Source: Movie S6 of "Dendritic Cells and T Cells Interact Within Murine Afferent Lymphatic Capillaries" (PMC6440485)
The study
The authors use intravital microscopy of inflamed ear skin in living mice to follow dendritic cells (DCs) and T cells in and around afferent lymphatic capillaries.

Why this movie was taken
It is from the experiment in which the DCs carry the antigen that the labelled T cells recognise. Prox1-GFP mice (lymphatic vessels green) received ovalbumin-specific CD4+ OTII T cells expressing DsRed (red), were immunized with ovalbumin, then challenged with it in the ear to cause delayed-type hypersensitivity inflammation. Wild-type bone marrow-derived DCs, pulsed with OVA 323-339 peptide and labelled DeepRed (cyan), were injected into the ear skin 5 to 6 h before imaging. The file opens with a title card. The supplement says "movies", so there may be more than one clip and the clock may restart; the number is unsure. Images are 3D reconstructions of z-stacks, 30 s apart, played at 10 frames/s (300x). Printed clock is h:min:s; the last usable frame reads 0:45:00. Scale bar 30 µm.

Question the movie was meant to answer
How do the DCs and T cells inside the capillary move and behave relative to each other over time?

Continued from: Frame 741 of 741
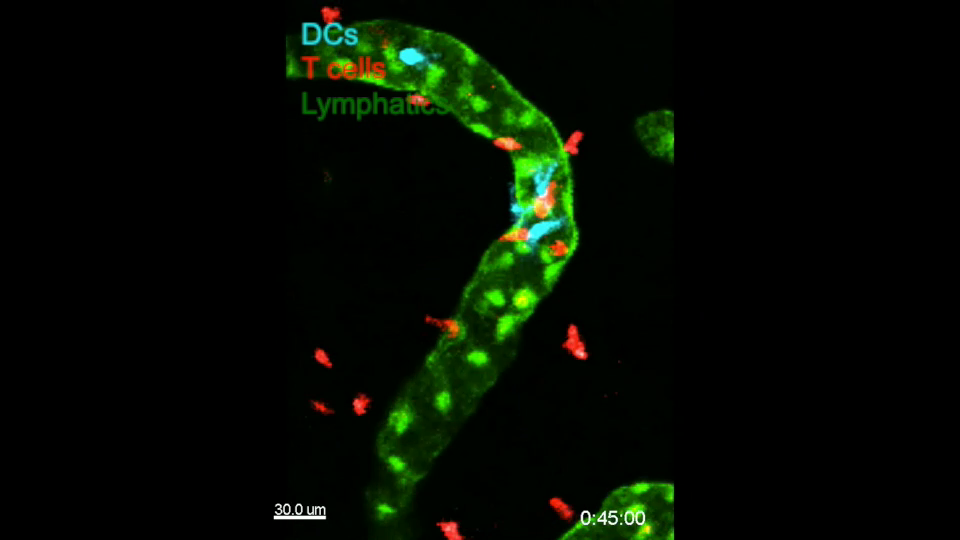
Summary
Afferent capillaries drain inflamed skin, and DCs and T cells share their lumen, where both crawl and patrol rather than being flushed along [PMC8161367]. In the first clip (0:00:00 to 0:44:30), three DCs already had OTII cells against them. The central DC left its junction by 21 min and crawled into the narrow branch at 4–5 µm/min, T cell mostly at its rear. The narrow-branch DC gained T cells at 5 and 14 min, dropped one at about 23 min, reversed, and met it again at 28.5 min. The edge DC stayed almost still among shifting T cells.

In the second clip (0:00:00 to 0:45:00), two DCs advanced around a bend; the leading one left its T cell behind, and the follower took it up. They gathered about five T cells by 18.5 min, then patrolled back and forth and passed each other; both were climbing at the end while another DC came the opposite way. Reversals and opposing traffic show active crawling rather than simple drift on lymph. T cells probably hold on by adhesion that lets them slide around the DC, and peptide recognition may strengthen it.

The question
The movie answers this partly. DCs and T cells form mobile, prolonged associations: T cells stay beside DCs that crawl, stall or reverse, and often end up at the rear. The central DC of the first clip is the best case, with T-cell contact for at least 44 min, probably by one cell (frames 77–405). In the second clip, one T cell stays with the lower DC for at least 13 min (from 21 to 34 min, frames 597–675). Association is often longer than any one pairing: T cells join, are dropped, are taken up by the next DC, or leave across the vessel outline. Contacts began before imaging and outlasted it, so full durations are unknown. Long proximity is not proof of recognition: in the study's recording with endogenous T cells, in a different inflammation, T-cell signal also stayed within about 3 µm of one DC for over 20 min. Without peptide-free DCs or a signalling readout here, antigen dependence is not shown.

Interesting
T cells often end up at the DC's rear, even after it reverses (frames 359 and 741). The rear may be the more adhesive end, or T cells may simply be dragged, follow or be exchanged. I am moderately confident of the pattern, not the cause. Tracking in 3D with a DC polarity marker, with ICAM-1 removed from DCs only, would test this; general LFA-1 blockade would not, because T cells also use LFA-1 and ICAM-1 to crawl on lymphatic endothelium [PMC8161367].

DCs turn back within capillaries and linger at the bend (frames 359, 597–741). Reversal is clear; its cause is not. Patchy CCL21, weak flow or T-cell contact could each contribute. Comparing paired and unpaired DCs while mapping CCL21 and tracer flow would separate these.

T cells cross the outline of the second vessel in both directions near DCs (frames 477–515, 560–580, 675–715), and one DC lies at or across its inner wall (frames 409–741). These may be entry and exit, or cells passing above or below; I am unsure. Optical sections with labelled basement membrane would show which.

